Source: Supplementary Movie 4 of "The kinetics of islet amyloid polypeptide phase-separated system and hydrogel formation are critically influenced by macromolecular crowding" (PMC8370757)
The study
IAPP is a 37-amino-acid peptide that forms amyloid in type 2 diabetes. The authors use rheology and live confocal microscopy to test how added viscosity (glycerol) or crowding polymers (dextran, Ficoll) affect IAPP assembly after liquid–liquid phase separation. There are no cells; the peptide is synthetic.

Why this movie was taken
It is a second movie of the dextran condition (title card: "dextran 2"). The mixture is 3.6 µM IAPP, 0.4 µM biotinylated IAPP and 0.08 µM fluorescein-labelled avidin D with 6% dextran (about 70 kDa), in a sealed, inverted well of a 96-well plate at 25°C. Green is fluorescein, reporting assembled IAPP. Each frame is a 3D reconstruction with the air–water interface at the front and the bulk solution behind. The field is 1417 × 1417 µm, starting from the well edge; z steps 5 µm. Stacks were taken back to back for at least 15 h; the time between frames is not given. Scale bar 200 µm. A colour bar at lower right is labelled Time.

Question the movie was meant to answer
With dextran present, how do the amount, position and movement of fluorescent IAPP material at the interface behave over time?

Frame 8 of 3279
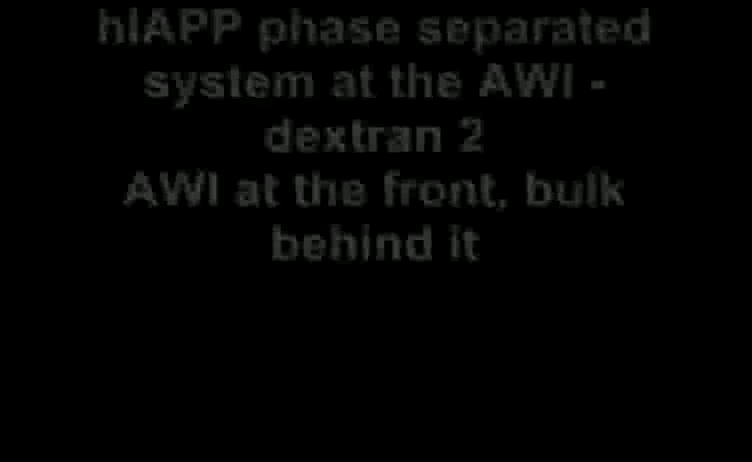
Human IAPP is a 37-residue hormone that beta cells store and release with insulin; in type 2 diabetes it deposits in islets as amyloid. Here the synthetic peptide assembles alone, without cells or membranes. In other work, the positively charged, amphipathic monomer gathers at air–water interfaces, where its hydrophobic face is exposed to air and crowding raises the local concentration. IAPP can also demix there into peptide-rich liquid droplets, which age into gels and beta-sheet fibrils.

One IAPP in ten carries biotin, and fluorescein-avidin binds it, so signal reports where labelled peptide has concentrated, but cannot by itself separate liquid droplet from gel or fibril. Avidin has several biotin sites and might also crosslink assemblies slightly.

The 6% dextran takes up volume, which should favour compact, associated peptide, but it also thickens the solution, slowing diffusion and droplet coalescence. It could also alter the interface itself. The movie tests which effects dominate, through the amount, position and mobility of interfacial material.

The peptide's state cannot be read yet: this frame holds only the title card, naming a phase-separated system with the interface in front and bulk behind. Its darkness is therefore not evidence that IAPP is still dispersed.

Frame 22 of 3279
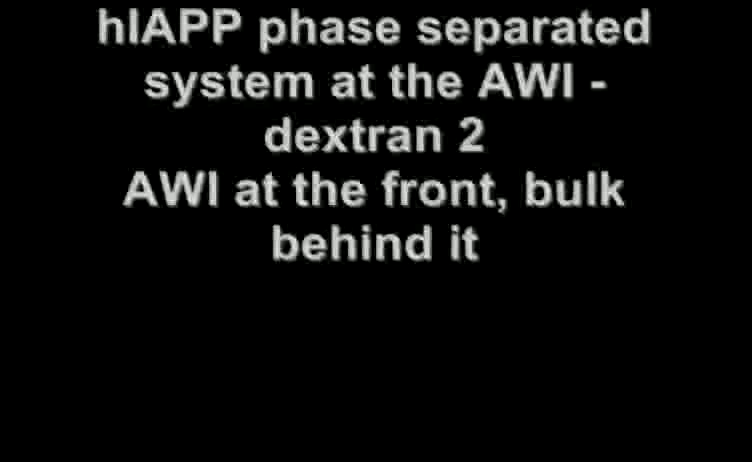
The IAPP still cannot be seen: only the title text has brightened, so this interval says nothing about whether the peptide has reached the interface, demixed or begun to form amyloid. The title's "phase separated" is the authors' description, not something the movie has yet shown.

Once the specimen appears, the first stack will matter most. Fluorescent material already at the interface would mean that labelled IAPP had gathered there before or during the start of imaging. A dark interface that brightens later would instead point to slow delivery through the dextran-thickened bulk, a lag in assembly, or both.

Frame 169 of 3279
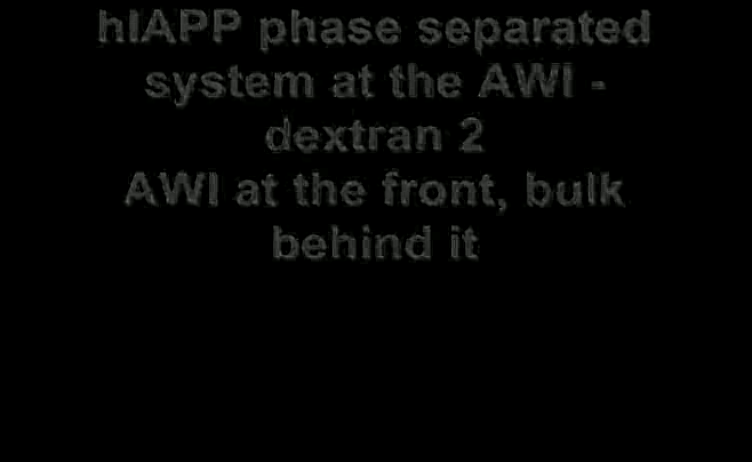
The IAPP mixture is still out of view: only the title card has faded, so this interval records no adsorption, demixing or amyloid growth, and the fading is not a loss of fluorescein signal.

When the stacks begin, where the labelled peptide sits in depth will be as informative as how much there is. Signal confined to the front would fit IAPP adsorbing and assembling at the air–water interface; signal spread behind it would suggest that dextran lets assemblies form or remain in the bulk. Movement will then help with the droplet-or-gel ambiguity. Separate bodies that drift, meet and round up into one would behave as liquid, whereas bodies that stick without merging, or move together as a sheet, would suggest a gelled or fibrillar network, although dextran's viscosity alone could also slow liquid droplets.

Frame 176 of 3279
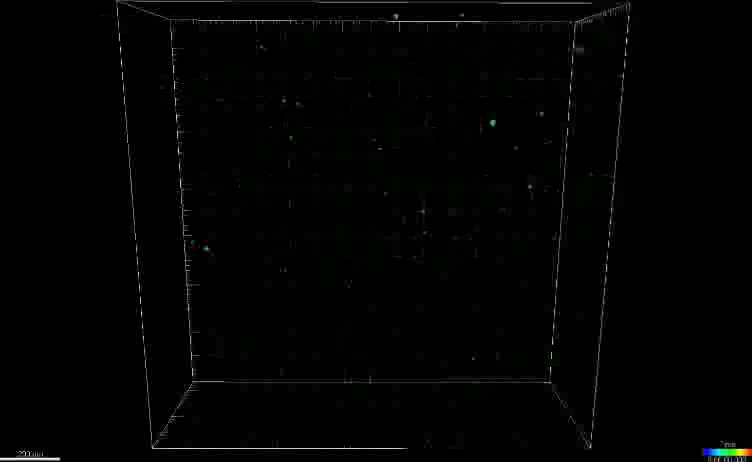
Labelled IAPP is now in view, and at this first look most of it does not appear concentrated enough to stand out. A few compact bodies are scattered through a largely dark volume, with no continuous film or network at the interface. The brightest look roughly 10–20 µm across, so each must hold a great many peptides. They could be early droplets, small gelled or fibrillar clumps, or avidin-crosslinked clusters formed during mixing.

Most of the peptide is probably still dispersed or in assemblies too small to detect, fitting either a lag before assembly or slow delivery through the dextran-thickened solution. The view is already at full brightness, so the darkness is not a fade-in, but heavy compression could hide faint or small assemblies. This one view also does not show whether these bodies sit at the interface or in the bulk, and their appearance after the title card is not new growth. This is the starting point for judging later accumulation and movement.

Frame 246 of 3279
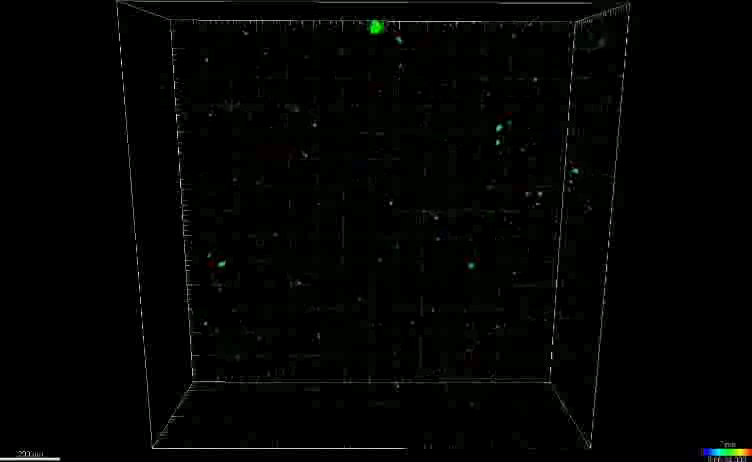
Labelled IAPP is being delivered to a slowly moving layer, where bodies stop and collect. A few bodies cross the volume in long, straight steps and then halt: one travels roughly 170 µm down and to the left, then comes to rest about 50 µm from the bright upper-right body, making a pair. While travelling they move about ten times faster than the bodies around them. They are probably coming through the bulk, by settling or solution flow, and being caught at the interface, although their depth is not measured.

The bodies already in the layer are not fixed. Most creep together toward the lower right, by tens of micrometres at most, which fits a shared flow better than independent wandering. The largest body, about 50 µm across, appears abruptly at the upper edge of the volume and then slides about 30 µm with this drift. So sudden an appearance fits a preformed assembly carried into view better than growth from monomer in place.

The rise in visible material is therefore at least partly transport. New assembly, or growth of clusters once too dim to see, could add to it. The members of the new pair do not touch, so they say nothing yet about liquid or gelled state.

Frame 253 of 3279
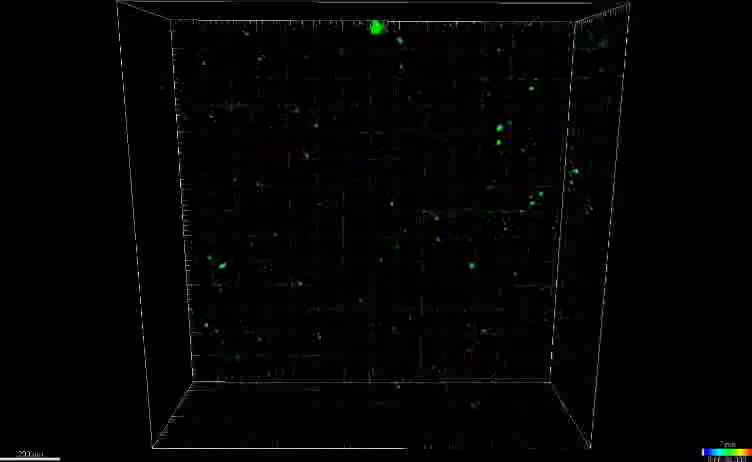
The IAPP bodies barely move over so few frames and gain a little signal. The upper-right pair and a small group below it stand out more, but with no film or clear rise in body number. Extra labelled peptide may be binding to these existing bodies, although compression refreshes alone could produce so small a change.

The near-stillness is expected: at its recent pace the shared drift would carry the layer only about 3 µm here. A body 10–20 µm across should also diffuse only a few micrometres over minutes, even in water, and less in dextran. The earlier journeys of tens to hundreds of micrometres therefore needed fluid flow or settling. Holding position now does not show that the bodies are gelled or anchored at the interface.

The upper-right pair stays about 50 µm apart without visibly touching, so its failure to merge cannot distinguish liquid droplets from gelled clumps.

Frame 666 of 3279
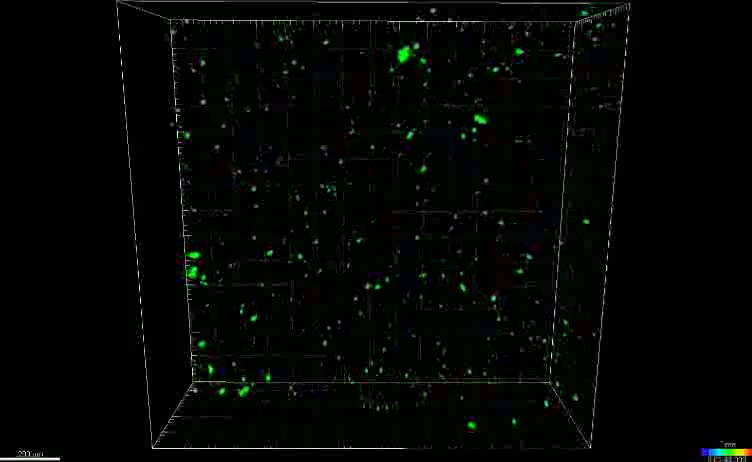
Labelled IAPP is accumulating much more widely: many small bodies have appeared across the volume, still separate, with about one and a half times as many by frame 613 as at frame 307. Some are clearly delivered, since fast-moving bodies keep arriving and then join the slow drift. Repeated nucleation or demixing, or growth of clusters once too dim to see, could supply the rest.

The slow bodies move as one field. They creep together down and to the right at first; the largest slides roughly 140 µm this way. Toward the end those on the right turn leftward while those on the left keep drifting right, so the field starts to converge. Such shared, turning motion fits flow rather than diffusion, though capillary attraction could contribute if the bodies float at the interface.

A body entering from the right travels left and meets the upper-right group, and an elongated body results and is then carried on as one piece. The largest also keeps its lumpy outline. Liquid drops should round up, even somewhat slowed by dextran, so these look more like sticky gels or fibrillar clumps. The contact is recent, however, and overlap in depth remains possible. No continuous film has formed.

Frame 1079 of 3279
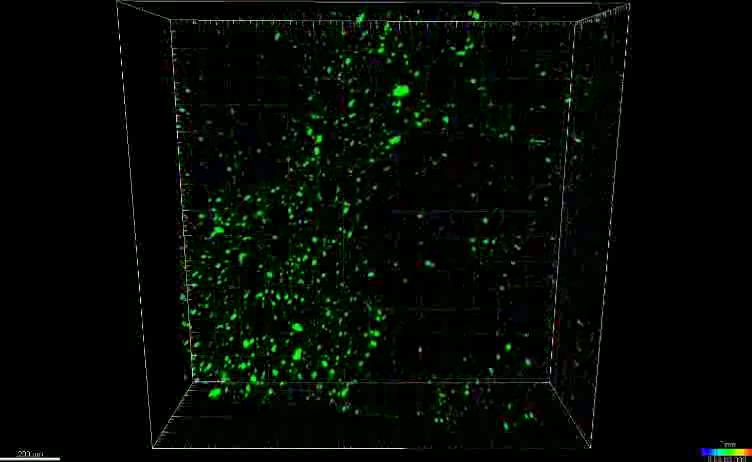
Labelled IAPP is swept into a crowded patch by a strong, organised flow, the fastest motion so far. Bodies first stream in from both sides toward a line running down the middle of the field, then the stream turns downward along that line. The downward sweep is fastest at around frames 900–1000; some bodies cover more than 400 µm within about 200 frames, roughly an hour if the recording lasts 15 h. The left and lower field fill, while the lower right is cleared behind a fairly sharp, curved edge. Uniform nucleation would not clear one side. Total signal more than doubles, so inflow across the edges and probably arrival from depth add to the rearrangement.

The stream also shows where the bodies are. Moving bodies disappear along one smooth, oblique line as they reach the lower face of the volume, lying near its back on the left and near its front on the right, and the side faces agree. They therefore occupy one thin, sloping sheet, not a spread through the bulk. That fits the air–water interface curving near the well edge.

Within this sheet overlap in depth is unlikely, yet crowded neighbours mostly stay distinct and the elongated body has not rounded up. This strengthens the case for gelled or fibrillar clumps over freely coalescing droplets. Shared surface flow, capillary attraction or a weak interfacial network could each draw them together. No continuous film is visible.

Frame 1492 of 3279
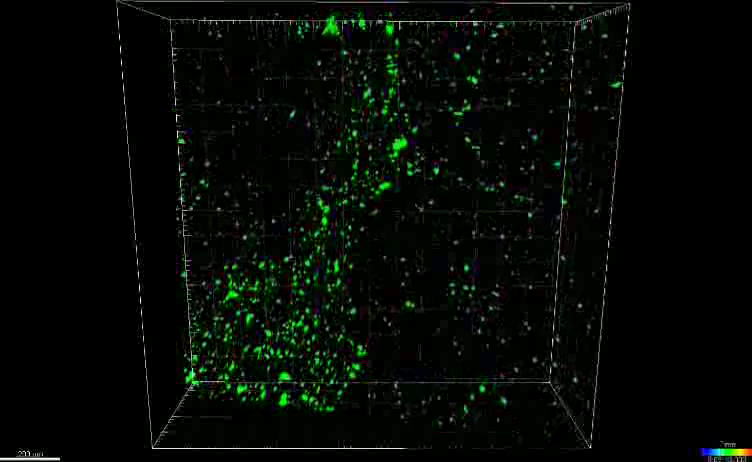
The sheet of IAPP bodies slides toward the lower edge of the field, slowing and packing as it goes. The largest covers very roughly 200 µm, moving fastest at first and then at about half that speed. Bodies farther from the lower edge move faster than those approaching it, so spacing shrinks and the link to the upper group narrows to a strand. A rigid raft would not deform like this; a converging surface flow slowed near the well wall, capillary attraction between floating bodies, or a soft contracting network could all do it.

The patch's straight lower border is where the sheet leaves the imaged volume, not its physical front. Some bodies disappear across it while a large irregular clump enters at the top, so local signal cannot be read as net assembly.

Neighbours crowd together yet remain distinct, one lumpy body becomes branched rather than round, and the largest gains a small attached neighbour without smoothing. This again favours gelled or fibrillar clumps that stick without fusing. Small bodies outside the patch become modestly more numerous, perhaps by new assembly or arrival from the bulk.

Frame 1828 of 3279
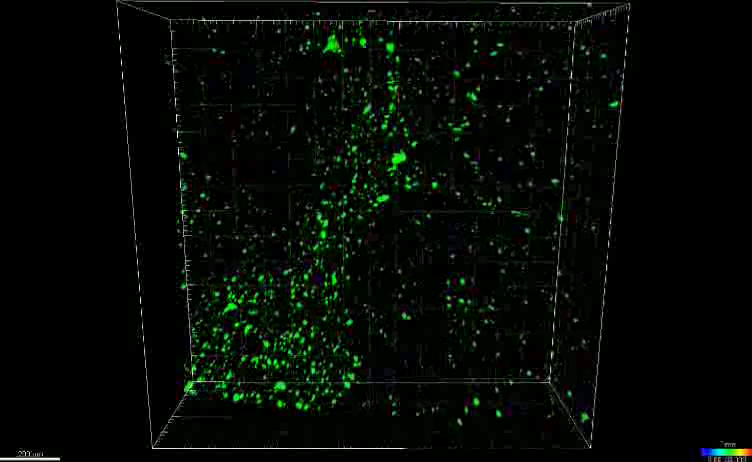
The drift of IAPP bodies is running down, and the crowded patch is settling into a slow, nearly coherent slide. Most bodies still move toward the lower edge, but the largest covers only about 45 µm, roughly a quarter of its previous distance, and its pace falls smoothly throughout. Isolated bodies outside the patch slow in step with it, so crowding alone cannot be the brake. A weakening flow, or a sheet at the interface growing stiffer everywhere, fits better. Bodies well above the largest move somewhat farther, and those near the patch's lower border much less, so mild compaction continues.

Small rows keep their order, and the branched and elongated bodies keep their shapes without visible fusion. This still favours stiff, sticky clumps, perhaps in a loosely coupled raft, although shared flow could also preserve spacing.

Outside the patch, scattered faint bodies persist and a bright clump enters at lower right. Neither shows net assembly clearly, and there is still no continuous film. Dextran may be slowing the motion, but this movie alone cannot separate its viscosity from weaker flow.

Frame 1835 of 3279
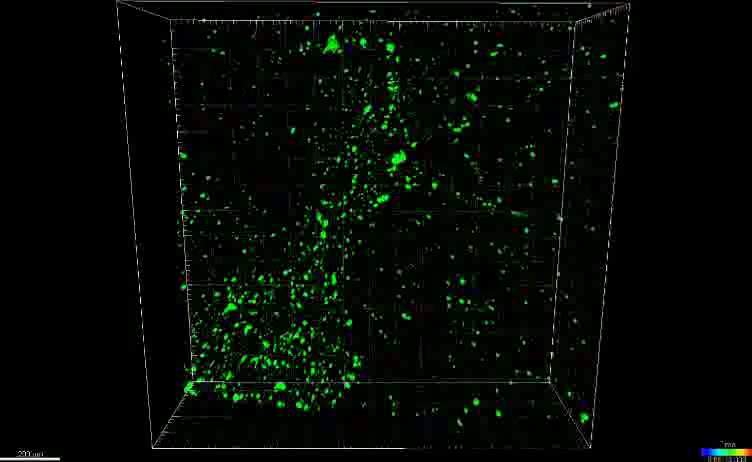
The IAPP bodies show no resolvable movement, fusion or new assembly over this short interval. The largest clump, the elongated body below it and the dense patch keep their places and outlines. That does not mean the slide has stopped: at the recent average pace, the largest body would move only about 1 µm, too little to resolve here. The unchanged shapes are also weak evidence for gelled or fibrillar material, because slow droplet fusion could escape notice over so few frames.

Many bodies sharpen in a single step, and signal outside the patch jumps by about a quarter at once, while everything stays in place. That fits a compression refresh, not a burst of peptide binding. Signal and counts of the faintest assemblies should therefore be compared only between like refreshes. Compared that way, faint bodies outside the patch have still become modestly more numerous since the fast sweep, but the larger bodies and their collective drift remain the more reliable evidence.

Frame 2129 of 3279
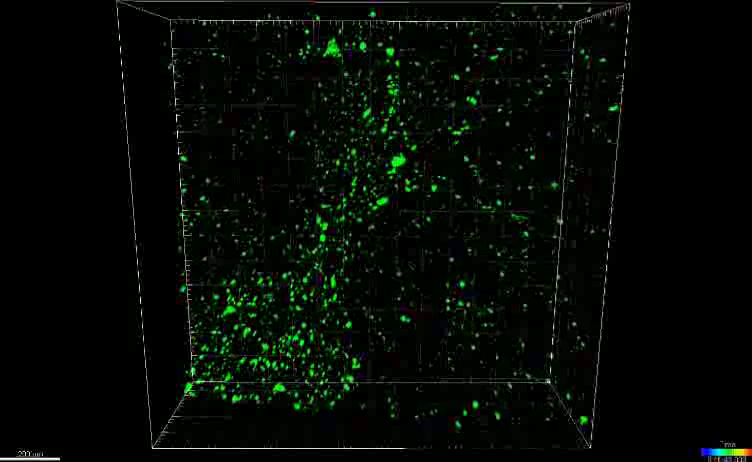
The IAPP bodies have nearly come to rest, as the drift and compaction run down further. The largest moves only about 10 µm toward the lower edge, roughly a quarter of its previous speed per frame. Bodies near the top, inside and outside the crowded strand, move slightly more, while those packed near the patch's lower border barely shift. Because sparse, well-separated bodies slow in step with the patch, jamming within it cannot be the whole cause. Flow may be fading, or a thin interfacial network too faint to see may be stiffening across the whole sheet. In other work, 4 µM IAPP without dextran gels at an air–water interface within about half an hour and keeps stiffening slowly for hours [PMC4989184].

The elongated body stays about twice as long as wide and the largest stays lumpy. The time marker advances evenly, so with at least 15 h recorded this interval lasts over an hour. Liquid droplets of this size would probably round up in that time despite 6% dextran, so the case for gelled or fibrillar clumps strengthens.

No clear fusion, new large body or continuous film appears. Some bodies look dimmer, but compression or bleaching could cause that, so it is not evidence of disassembly.

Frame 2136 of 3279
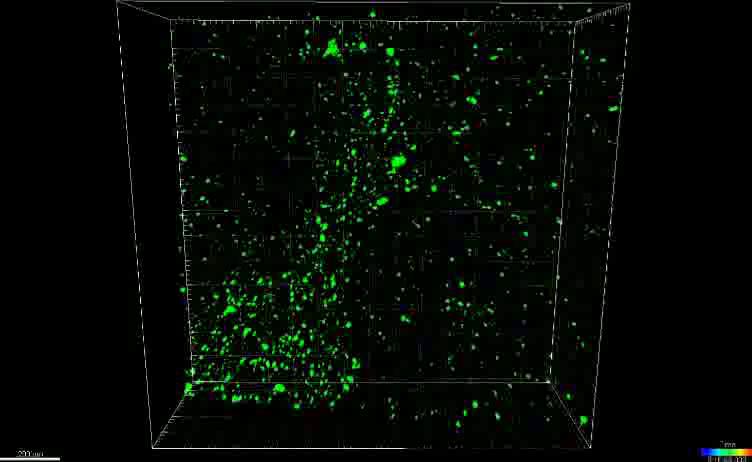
The IAPP bodies hold their positions and shapes, with no resolvable drift, fusion or new assembly. The largest clump, the elongated body below it, the lumpy body at the top and the bright members of the crowded patch all keep their outlines and spacing. At the recent pace the largest would move only a fraction of a micrometre over these few frames, so this fits the run-down of flow but cannot show that the bodies have locked into a gelled network. Brownian motion of clumps this size in dextran would probably also be too small to see here.

Small bodies within the patch and strand brighten, dim or blur in straight-edged blocks, which points to compression rather than peptide binding or dissolving. Parts of the patch's border follow the same blocks, so its local sharpness should not be taken as the edge of a physical film or raft.

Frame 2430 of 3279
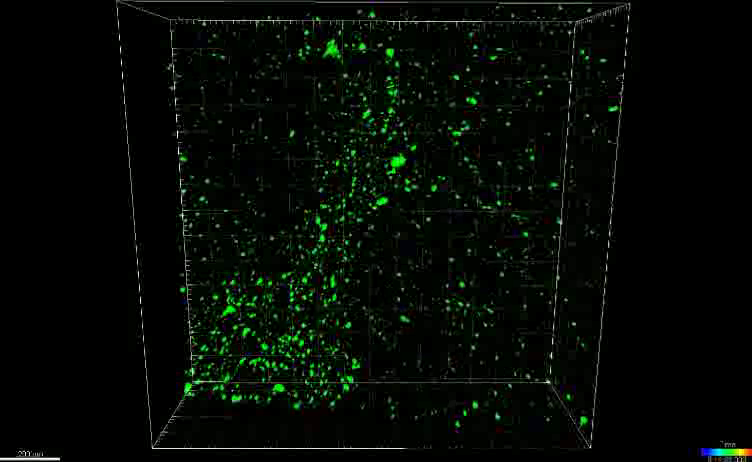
The IAPP bodies are arrested. The largest clump, the elongated body below it, the top clump and nearly all the other bodies that can be followed keep their places to within about 4 µm, with no visible fusion or new large body. Scattered bodies outside the patch are equally still, so packing alone cannot explain it.

The time marker keeps advancing evenly, so this is at least 1.4 h of real stillness and not a frozen picture. Ending flow would not be enough: a freely suspended 10 µm body should diffuse roughly 10 µm along each axis in that time, even at the roughly 3 cP measured elsewhere for 6% dextran of this size [PMC2937285]. The smaller bodies that can be followed do not wander either. They are therefore being held, most likely by a faint gel or fibrillar network in the interfacial sheet or by pinning at the interface.

The amount of signal is nearly steady, which would fit assembly and delivery reaching a plateau, perhaps as free peptide runs out. The notion of a plateau applies best to the larger bodies, because the faintest change with compression.

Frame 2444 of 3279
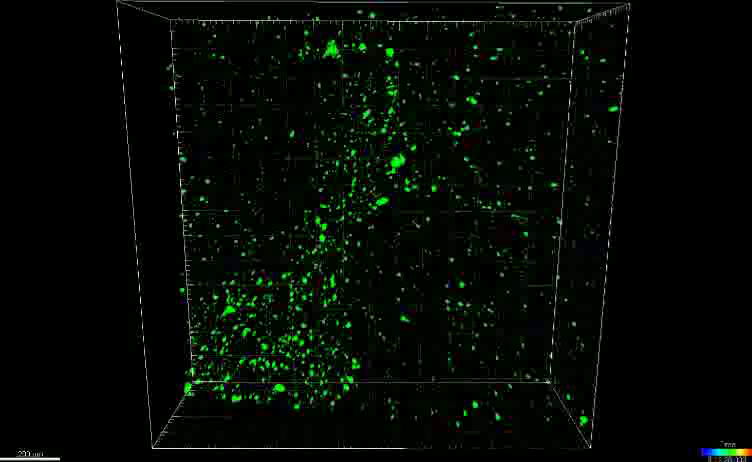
The IAPP bodies remain arrested, with no resolvable drift, fusion or new assembly. The largest clump, the elongated body below it and the clump near the top keep their positions and irregular outlines, and so do isolated bodies outside the crowded patch.

Many faint bodies, especially along the strand, dim or sharpen together in one block-wise refresh, so this is not dissolution. The larger bodies do not jump at that refresh, so stale compression was not hiding slow motion. This supports real stillness, as expected if the clumps are pinned at the interface or held by a faint gel, although an interval of only a few minutes adds little by itself.

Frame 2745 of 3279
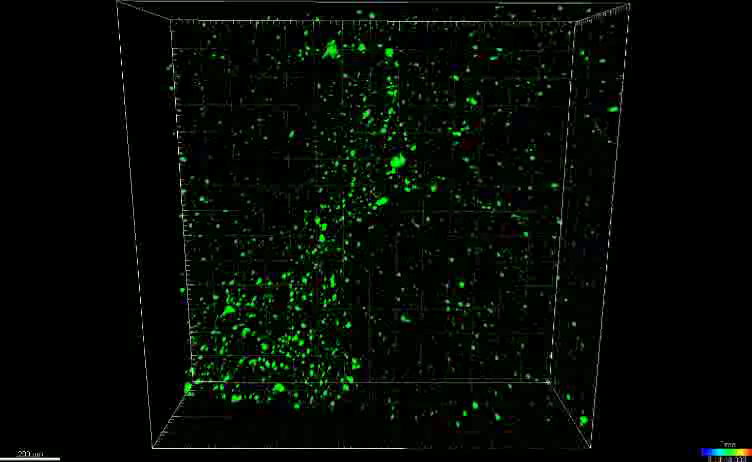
The IAPP bodies remain arrested, with no resolvable drift, fusion, new large body or continuous film. The largest clump, the elongated body below it and the clump at the top keep their places and irregular outlines, as do the sparse bodies outside the patch.

The end of the collective slide needs no special explanation: if flow kept fading at its earlier rate, the drift left here would be under 1 µm. The stronger clue is the lack of independent wandering. Small bodies should diffuse faster than large ones, yet nearly all the small bodies that can be followed also stay within about 4 µm. The time marker moves on by well over an hour, so this is real time, and the bodies must be held, probably by a faint gel or fibrillar network or by pinning at the interface.

The larger bodies show no clear gain in signal from further binding. Total signal slips by only a few per cent, as mild bleaching or encoding could cause, so there is no evidence of disassembly. Delivery to the sheet and assembly within it have visibly ended.

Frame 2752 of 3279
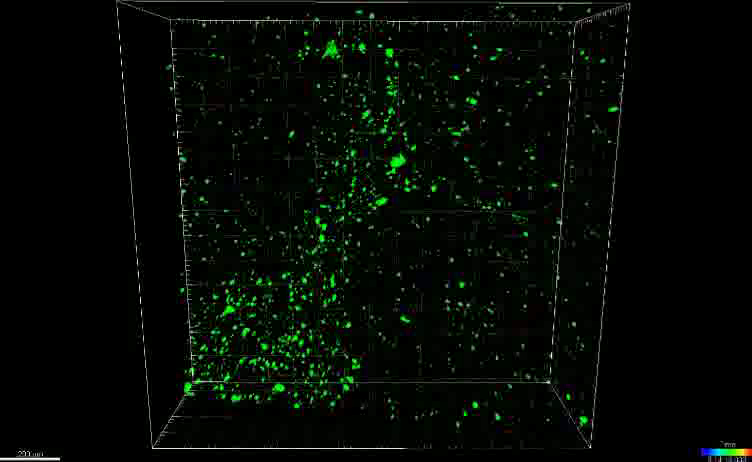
The IAPP bodies remain at rest, with no resolvable drift, fusion or new assembly. The largest clump keeps its lumpy outline, the elongated body below it has not rounded up, and both the bright members of the crowded patch and the isolated bodies outside it hold their places.

Many faint bodies along the strand and to its right are redrawn, fade or sharpen in one block-wise step and then stay that way, so this is a compression refresh rather than peptide binding or dissolving. The larger clumps do not jump at that step, which again shows that slow drift was not being hidden.

So few frames add nothing new about what holds the bodies. The faintest cannot be followed reliably across refreshes, so the argument from missing diffusion rests on the bodies bright enough to recognise on both sides of one.

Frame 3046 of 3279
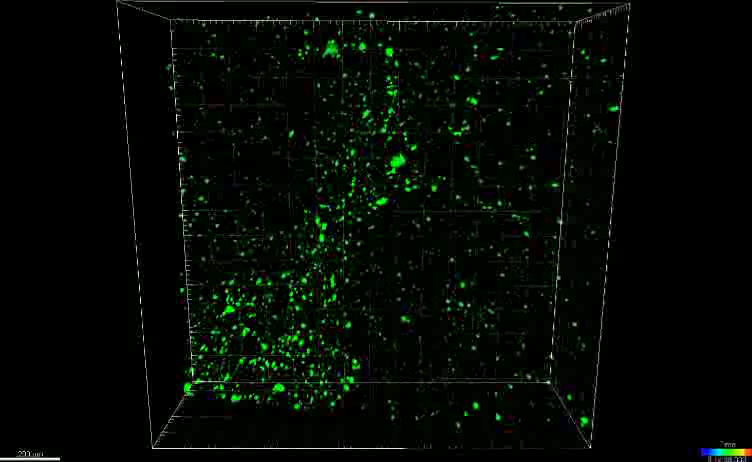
The IAPP bodies stay arrested, with no resolvable drift, collective flow or fusion. The largest clump stays lumpy, the elongated body below it has not rounded up, and the patch and strand keep their spacing. This still fits stiff clumps pinned at the interface or held in a faint gel, but not uniquely.

One isolated body to the right of the patch dims and looks rounder. It loses signal and outline together without moving, so this is weak evidence for a liquid droplet relaxing. The top clump also looks slightly duller, while the largest stays bright. Uniform bleaching or general disassembly would probably affect them more evenly, and lossy encoding could explain such patchy fading.

The durable result is where the peptide ended up: with dextran present, labelled IAPP was gathered by flow into a patch of discrete clumps that came to rest without forming a visible continuous film. Whether dextran caused that pattern needs the dextran-free condition for comparison.

